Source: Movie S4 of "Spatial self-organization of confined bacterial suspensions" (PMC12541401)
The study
The authors sandwich droplets of swimming Escherichia coli (W3110, constitutively expressing green fluorescent protein) between two flat glass plates 130 µm apart, and vary droplet size and cell concentration. The plates do not let oxygen through, so it enters only at the air-liquid interface around the droplet's perimeter. The buffer contains only salts the cells do not metabolise, so they swim but do not proliferate.

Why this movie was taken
It is the small, concentrated case (radius about 1.4 mm, 4 × 10^10 cells/mL, initially uniformly dispersed), to compare with a small dilute and a large concentrated droplet. Single panel, whole droplet seen from above in depth-averaged bright field, 4× objective, 30 °C. In the authors' bright-field movies darker is said to mean more cells; this is stated for another movie and assumed here. Imaging starts about 1 min after the droplet flattens; population movies are taken at 1 frame per second, but playback sampling is not given. The printed clock is not fully legible. No scale bar is visible.

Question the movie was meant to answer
How are the cells distributed across a small, concentrated droplet, and does this change over time?

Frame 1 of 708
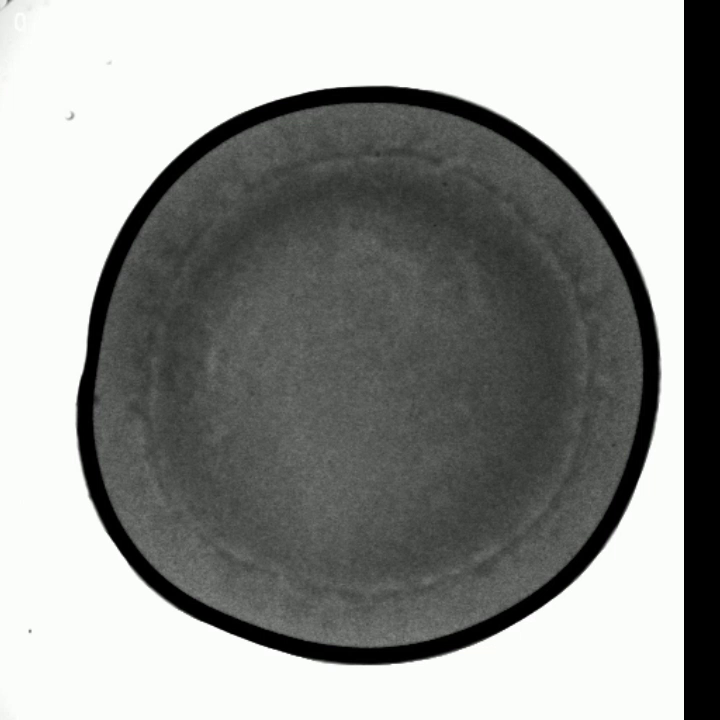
This system is a dense population of E. coli that reshapes its own oxygen supply. Each cell swims with flagella powered by the proton motive force, which respiration sustains when oxygen is present. E. coli also performs aerotaxis, biasing its runs toward favourable oxygen levels. Here oxygen enters only at the droplet's perimeter, whose curved meniscus refracts light into the black rim, and the respiring cells consume it as it diffuses inward. With no growth, any change in local density must come from cells being redistributed. The experiment asks what pattern results when the droplet is small but crowded.

The population already looks non-uniform, although it was loaded evenly about a minute before. An outer zone about as pale as the centre ends at a thin, slightly ragged ring, roughly a quarter of a millimetre from the air, and a darker band lies farther in. If darker means more cells, bacteria are enriched about 0.2 mm inside the ring, not right at it. The ring probably marks where oxygen runs out: in the authors' oxygen-dye recording of this droplet (Movie S5), the dye reaches its low-oxygen level at about that depth. In a comparable droplet filmed at high magnification (Movie S3), cells outside the boundary swim and those inside have nearly stopped, so swimmers may accumulate where they stall. This frame shows neither swimming nor oxygen, and loading flows could contribute to the uneven band.

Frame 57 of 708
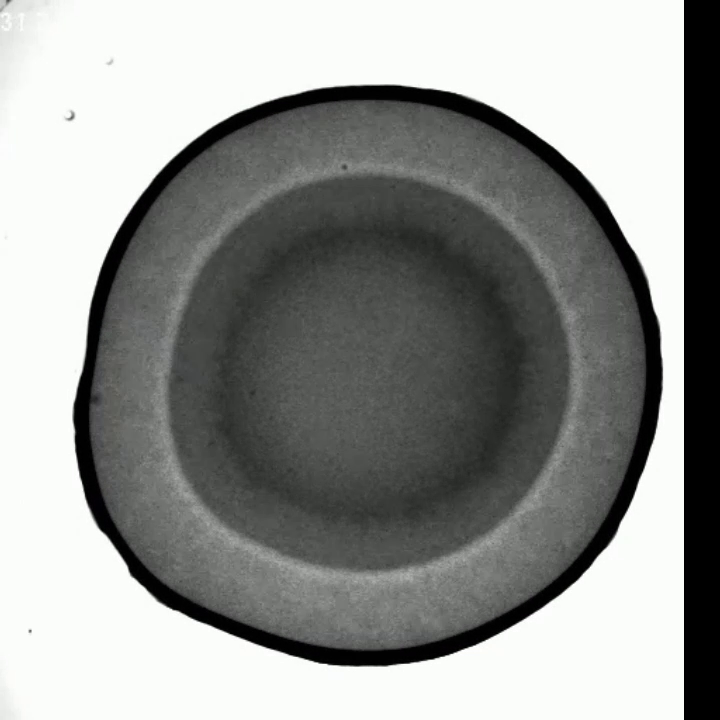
The population is sorting into a cell-poor shell and a crowded core. The shell has paled and widened from about a quarter to more than a third of a millimetre, while the interior next to it stays darker, so cells are probably leaving the shell and stopping inside. This looks like positive feedback: as swimmers are trapped where oxygen runs out, fewer respiring cells remain outside, oxygen reaches deeper, and the boundary retreats inward. The shell is palest right against the core, where this capture should deplete it most.

The ragged, mottled transition gives way early to a clear step, which then smooths and creeps inward more slowly. Swimming in the shell probably evens it out.

The darkest band lies well inside the boundary, around a paler centre, and moves inward by about 0.2 mm, fastest at the start. Cells may keep swimming briefly after oxygen is exhausted and stall deeper, or dense suspension may sink and spread inward, which would fit the band's scalloped inner edge. Aerotaxis away from high oxygen is less likely, because the same strain gathers at the air interface in the authors' aerotaxis recording (Movie S6).

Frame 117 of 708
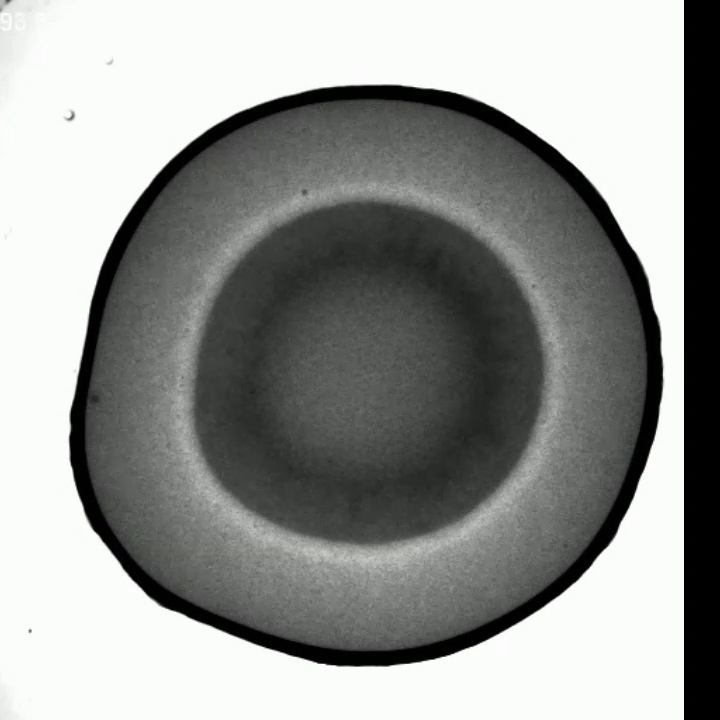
The crowded core keeps shrinking, its border moving inward at about 16 µm per minute with a slight slowing at the end. It loses about a quarter of its area as the shell widens to roughly half a millimetre. Probably the thinning inner shell consumes less oxygen, so oxygen advances and reawakens cells at the core's edge. Some of these would swim inward and stall again, a relay that packs the core while its border retreats.

Two changes fit. The core's outer part darkens into a broader, denser band, and this band travels inward with the boundary, encroaching on a centre that barely changes and so has probably received few cells yet. Simple trapping at the oxygen limit would not by itself move material this deep. Swimmers pushing on the arrested cells, or dense suspension sinking and creeping inward, could contribute; faint radial streaks in the band hint at such transport, but the depth-averaged view cannot separate these.

Cells also move the other way. The shell pales further beside the core while its outer part darkens toward the air, so some swimmers are probably climbing the oxygen gradient to the interface. A lighting drift would not brighten one side of the shell and dim the other.

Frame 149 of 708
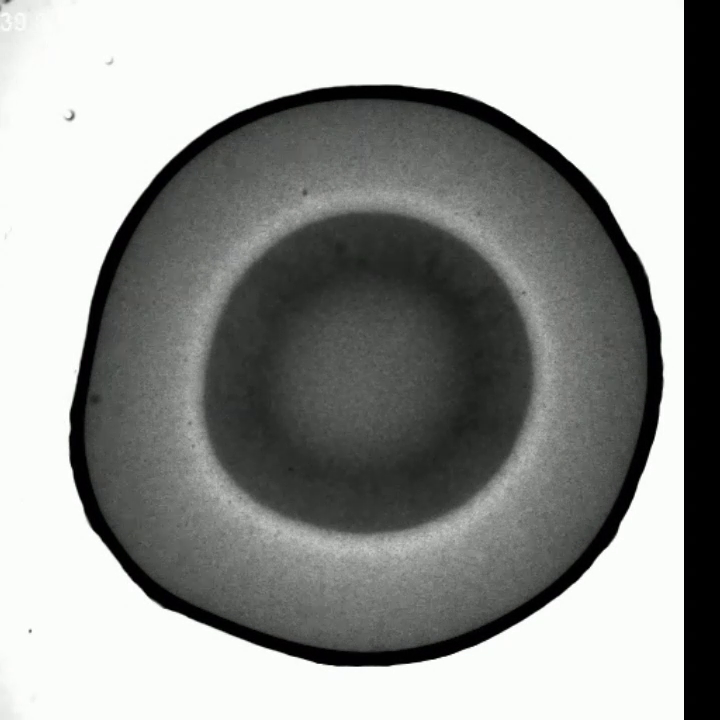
The core is still contracting, but somewhat more slowly: it loses about a tenth of its area while the shell widens to nearly 0.6 mm. A slowdown fits an oxygen supply that must cross a longer path and then meets densely packed, oxygen-hungry cells as it reaches them, although the frames show no oxygen.

The core's two edges look as if different processes set them. The outer edge stays sharp and recedes smoothly, as expected if cells switch between swimming and arrest over a narrow oxygen range. The inner edge of the dense band is gradual, and it advances at least as far, closing in on the paler centre. That centre shrinks without clearly darkening, so it is being overrun more than evenly compacted. Brownian motion of non-swimming bacteria is probably too slow for this. Dense suspension spreading along the lower plate, with dilute fluid returning above, or cells still swimming inside, would fit better. Faint mottling in the band persists but cannot decide between them.

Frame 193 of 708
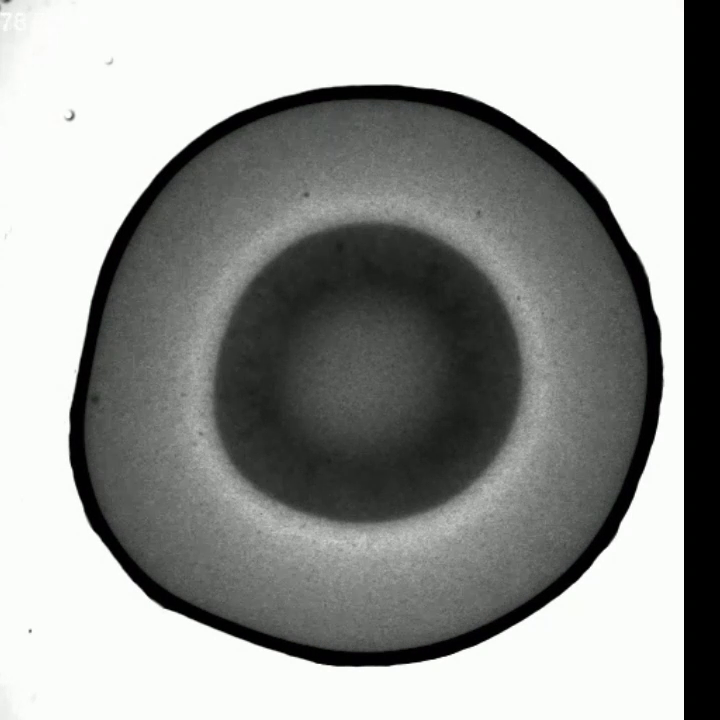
The core contracts at an ever slower pace while its cells are packed more tightly. It loses roughly an eighth of its area as the shell widens to about 0.64 mm, but the border has slowed to roughly 8 µm per minute, about half its pace earlier in the movie. Oxygen crossing a longer path and meeting a denser, oxygen-hungry edge would explain this. The dense band keeps about the same width while moving to a smaller radius, and it darkens more evenly. Its ring-shaped area therefore falls as local density rises, consistent with cells released at the core's border swimming inward and stalling again.

The two borders still move together, so the paler centre keeps shrinking and perhaps dims slightly, hinting that some cells now reach it.

One dark clump in the outer core stays put while the border closes in on it. If it moves freely with the suspension, the border is advancing through nearly stationary material, which favours oxygen re-awakening cells over bulk inward flow. It may be stuck to a plate, however, so sinking dense suspension remains possible.

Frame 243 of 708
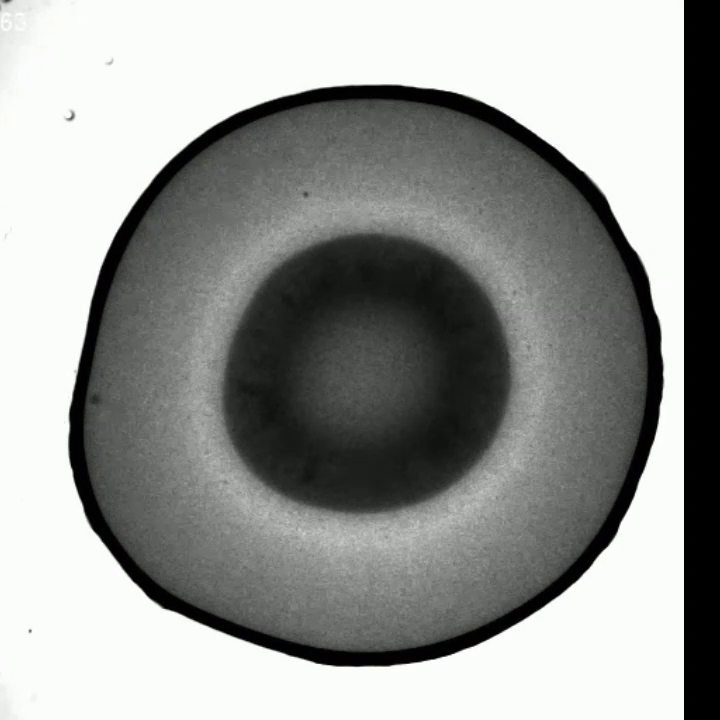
The core keeps compacting while its border moves at its slowest, about 8 µm per minute, picking up only slightly toward the end. The core loses about a seventh of its area and the shell widens to roughly 0.7 mm. The core's share of the total darkening hardly falls, so most cells freed at its edge are probably repacked inside rather than lost to the shell. The shell's pale zone next to the core also broadens outward, so depletion there continues.

The dense band darkens around the whole circle, most strongly in its middle and inner part rather than at its outer edge. Incoming cells are therefore not simply stacking up at the border. The paler centre shrinks and dims slightly, so a little material probably reaches it.

Small dark patches in the band, some drawn out radially, keep their places over several minutes while slowly reshaping, whereas the fine texture of the shell is renewed within a minute. This fits nearly arrested cells inside and swimmers outside. The earlier clump fades without moving as the border reaches it, and new clumps form elsewhere. The border therefore seems to cross nearly stationary material, although slow sinking or local flow probably gathers the new clumps.

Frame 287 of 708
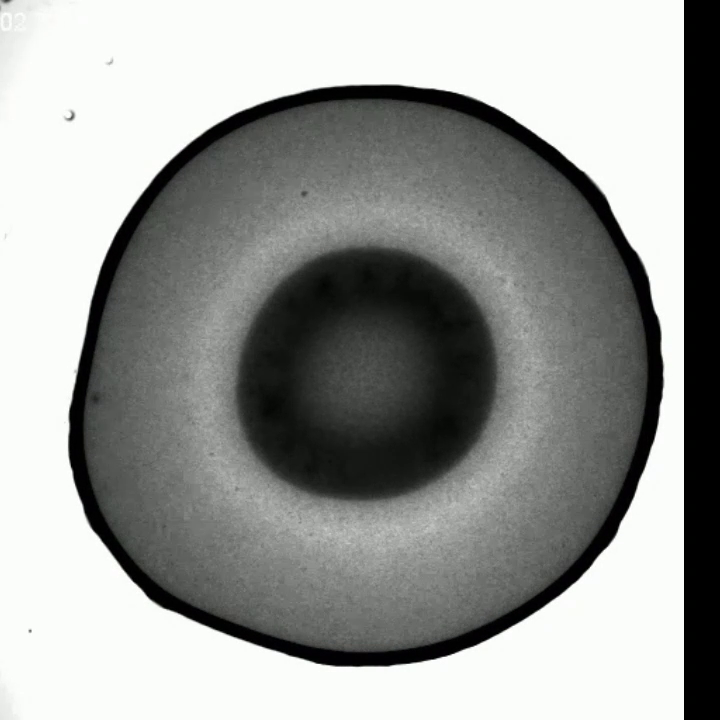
The reawakening front speeds up: the core's border moves inward about twice as fast by the end of this interval, at roughly 15 µm per minute. The core loses about a sixth of its area and the shell widens to nearly 0.8 mm, so its rising density is not holding the border back. That fits a sparse shell passing more oxygen to an ever-shorter core edge, though falling respiration per cell could also contribute.

The dense band darkens further and narrows, because its outer border advances about three times as far as its diffuse inner edge. Reactivation at the border now outpaces inward packing. The paler centre also dims a little, suggesting that some cells or dense suspension are reaching it.

Several compact dark clusters develop within the band, and some hold their places as they darken, so their material is largely at rest. Their spacing, about 0.2 mm, is comparable to the 130 µm plate gap, as expected for gap-spanning plumes of dense suspension, though collective swimming could also cluster cells. An older clump near the border stays put, then fades as the border nears, perhaps dispersed by reactivated swimmers.

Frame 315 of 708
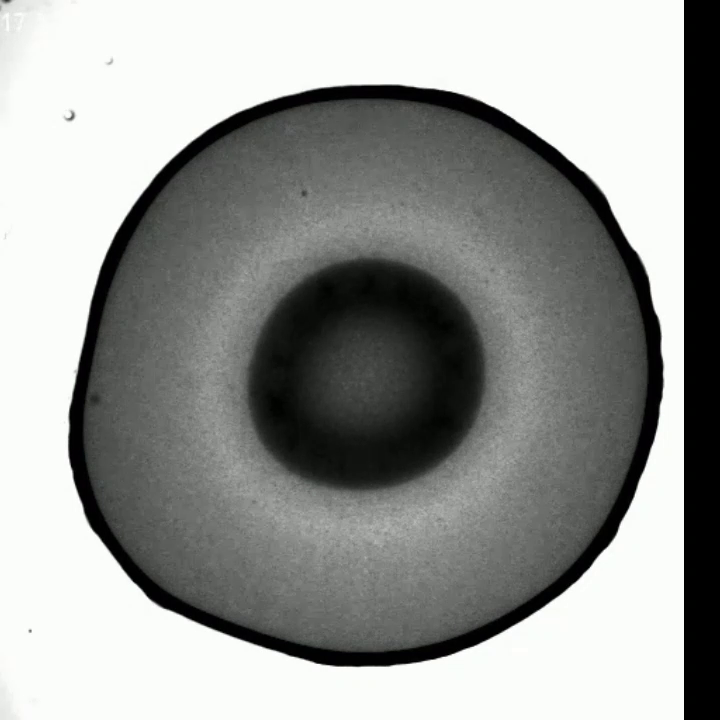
The core is now shrinking faster. It loses another sixth of its area in roughly two-thirds as many frames, and the shell widens to just over 0.8 mm. With less edge to invade and fewer cells still oxygen-starved, oxygen probably needs to wake fewer bacteria for each further step inward.

The shell's pale inner zone also seems to stop clearing and darken slightly, with its palest part now a little away from the core. If real, and not an illumination change, awakened cells are spreading outward as well as being recaptured, so the core may be starting to leak swimmers rather than only concentrating them.

The core's paler centre keeps shrinking and dims slightly as the dense band closes in. Clusters near the border mostly persist, shifting inward less than the border itself. Oxygen-driven reawakening therefore seems to overtake the dense material while some inward transport continues. The clusters blend into their surroundings late on, where the image is nearly black and density differences become hard to read.

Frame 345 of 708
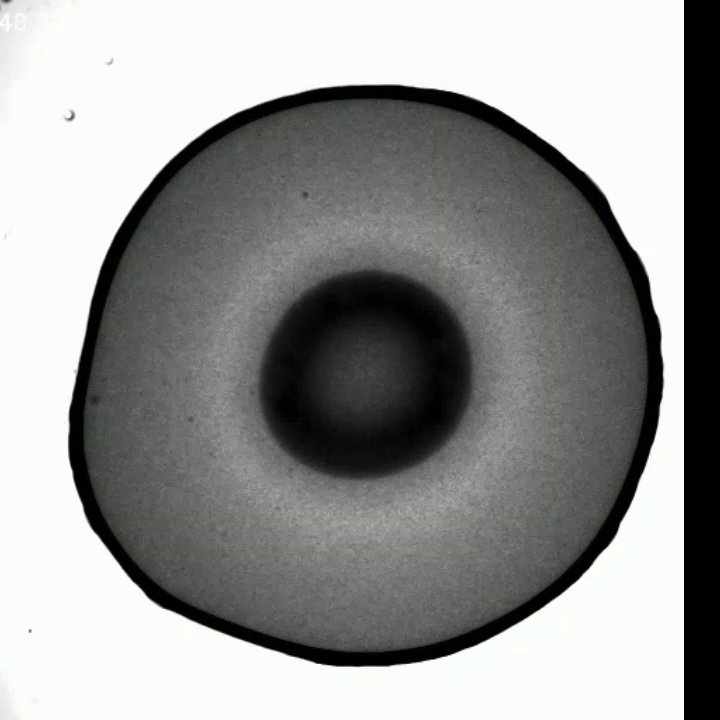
The awakening front keeps pace with its earlier speed-up but does not clearly accelerate further. The core loses about a fifth of its area, mostly because a similar inward step takes a larger share of a smaller core, and the shell reaches nearly 0.9 mm. Oxygen supply through the sparse shell therefore still seems able to outpace demand at the core's edge.

The dense band is now being eroded more than carried inward. Its outer border advances clearly, its diffuse inner edge only slightly, so the band narrows, and a persistent cluster near the border shifts less than the border does. This favours cells regaining motility at the edge over bulk contraction. The centre still dims modestly, so some cells or suspension probably reach it.

The shell also darkens, especially in a soft fringe around the core, strengthening the idea that reawakened swimmers are escaping outward as recapture weakens. A change in lighting could contribute, but would not by itself produce a fringe there.

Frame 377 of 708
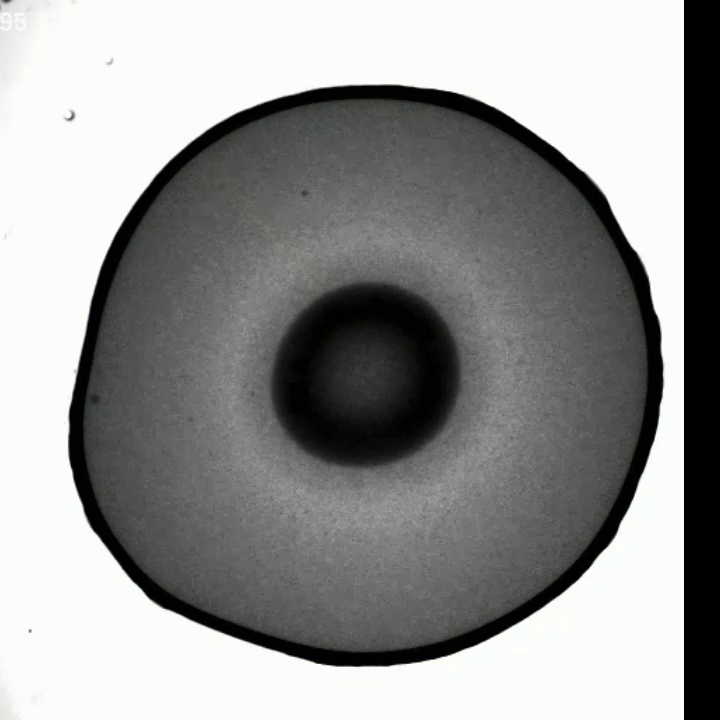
The reawakening front keeps eating into the dense band at a steady pace, about 14 µm per minute, so rising crowding in the core still does not hold it back. The core loses a little over a fifth of its area and the shell reaches about 0.95 mm. The band's diffuse inner edge advances too, at least half as far as the outer border, and the paler centre shrinks and dims by nearly a fifth. Some cells or dense suspension are therefore still carried deeper, while the band thins only a little.

Other cells probably swim outward: the darker fringe around the core broadens, and the shell's palest ring stands farther from the core and contrasts less with its surroundings. Random swimming in oxygenated fluid would even out the shell this way, with inward capture weakening as the core's edge shortens. Packing inward and release outward thus seem to run together, with release winning.

The clusters in the band become less distinct, perhaps because the front disperses them, though near-black saturation could hide them.

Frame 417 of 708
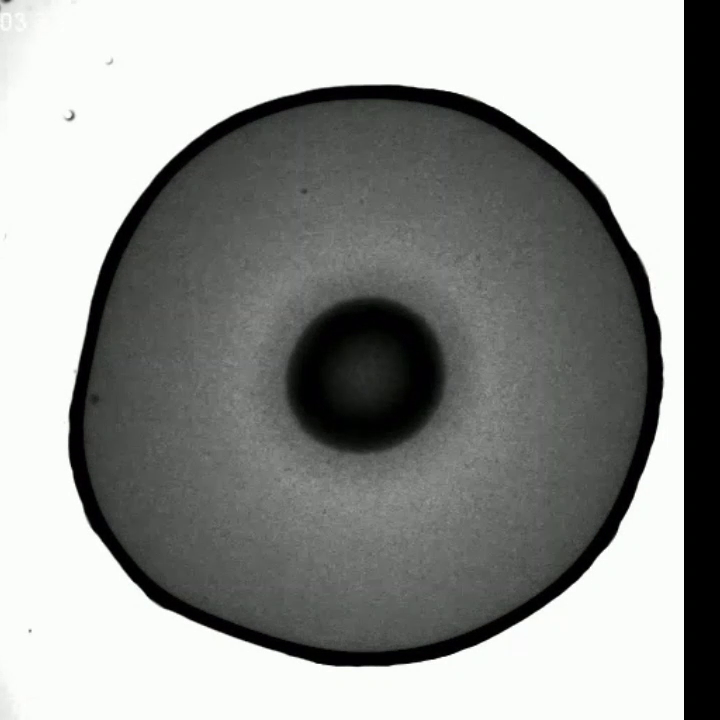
The reawakening front still closes in at a nearly constant speed, taking more than a quarter of the core's area and leaving it on only about 7% of the droplet, inside a shell about 1 mm wide. Because the core's edge keeps shortening, a steady step frees fewer starved cells each time, and the oxygen crossing the shell converges on less edge. This probably offsets the longer diffusion path.

Repacking continues. The band's diffuse inner edge advances somewhat less than the outer one, and the paler centre shrinks and dims further: some cells or dense suspension probably still move inward, although near-black tones make the edge hard to place.

Outside, the soft fringe travels inward with the core, and the pale ring beyond it contrasts less with the shell. Reawakened swimmers escaping and mixing outward would fit, though cells still approaching the core could contribute.

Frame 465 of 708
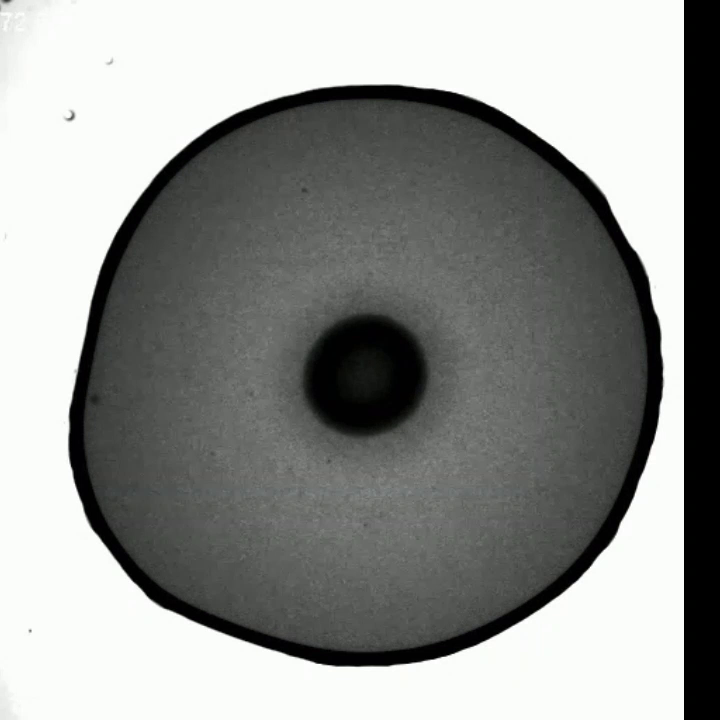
The reawakening front keeps closing in at a nearly constant speed, so the crowded core loses nearly 40% of its area, falling to about 5% of the droplet inside a shell almost 1.1 mm wide. By simple diffusion, ignoring respiration in the shell, oxygen reaching each stretch of edge should rise once the core's radius falls below about a third of the droplet's, a point already passed. That focusing probably offsets the longer path and high demand.

The centre now dims clearly as the dense band closes over it. The band keeps roughly its width at a smaller radius, so inward transport continues and cells or dense suspension are very probably reaching the middle. Near-black tones hide how many remain in the band.

Outside, the pale ring flattens and the shell becomes more even, as expected if swimmers mix through oxygenated fluid while inward capture weakens. The persistent soft fringe fits swimmers released at the core's edge, though arriving cells could also form it.

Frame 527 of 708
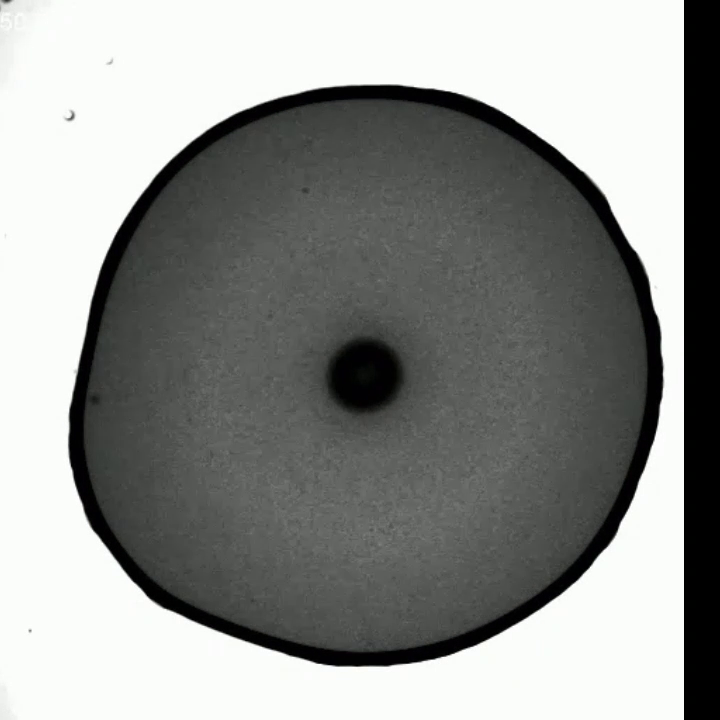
The core is now giving cells back to the shell rather than only compacting. It loses nearly two-thirds of its area, falling to just under 2% of the droplet, as its border keeps a steady or slightly quicker inward pace through a shell about 1.2 mm wide. At typical E. coli volumes, even near close packing, a core this size could hold only about a quarter of the loaded cells, so most must now be outside it.

The shell darkens broadly and gradually, most clearly in its formerly pale inner part, and becomes more even. This supports reawakened swimmers escaping and mixing outward, though a lighting drift could add to it. The fringe around the core shrinks with it, perhaps because fewer cells are released along a shorter edge.

Inside, the paler centre fades to a faint spot as the band closes over it and narrows. Some cells or suspension still reach the middle, but near-black tones hide how densely they pack.

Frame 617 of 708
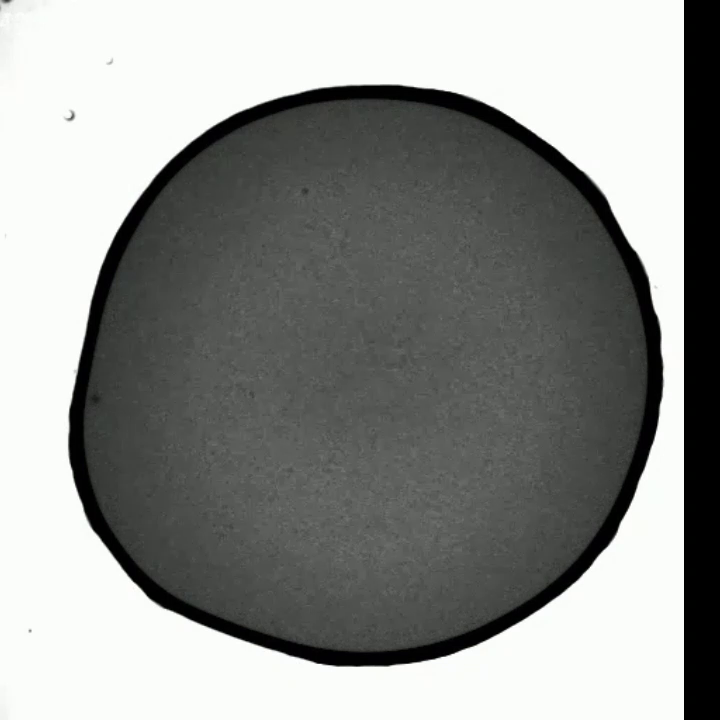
The last of the crowded core dissolves, and its cells mix into the rest of the population. The core's border speeds up as it closes from about 0.18 mm radius, passing 20 µm per minute, and the mass becomes a pale, irregular remnant before vanishing. Oxygen converging on so few starved cells probably reawakens them almost together. A broad, faint halo outlasts the core, then flattens over a few minutes. With no core left to attract or trap cells, it must be released material spreading outward, which strengthens the reading of the earlier fringe. Mixing this fast indicates swimming, so many arrested cells were probably dormant, not dead.

The interior is now nearly even, but the droplet is not. The outer quarter-millimetre is darker than the interior, whereas it was as pale as the centre at the start, so some cells have probably gathered toward the air by aerotaxis.

No new core forms, although the same cells formed one when evenly dispersed at the start. Unchanged respiration should exhaust oxygen in the middle again. Each cell therefore probably consumes less now, perhaps because internal reserves are running down. The oxygen-dye recording of this droplet (Movie S5) fits: oxygen falls off over most of the radius rather than within a quarter of a millimetre, through an outer zone at least as crowded. The dye still reads least oxygen at the centre, however, and it is uncalibrated. Weaker swimming could also prevent a new core.

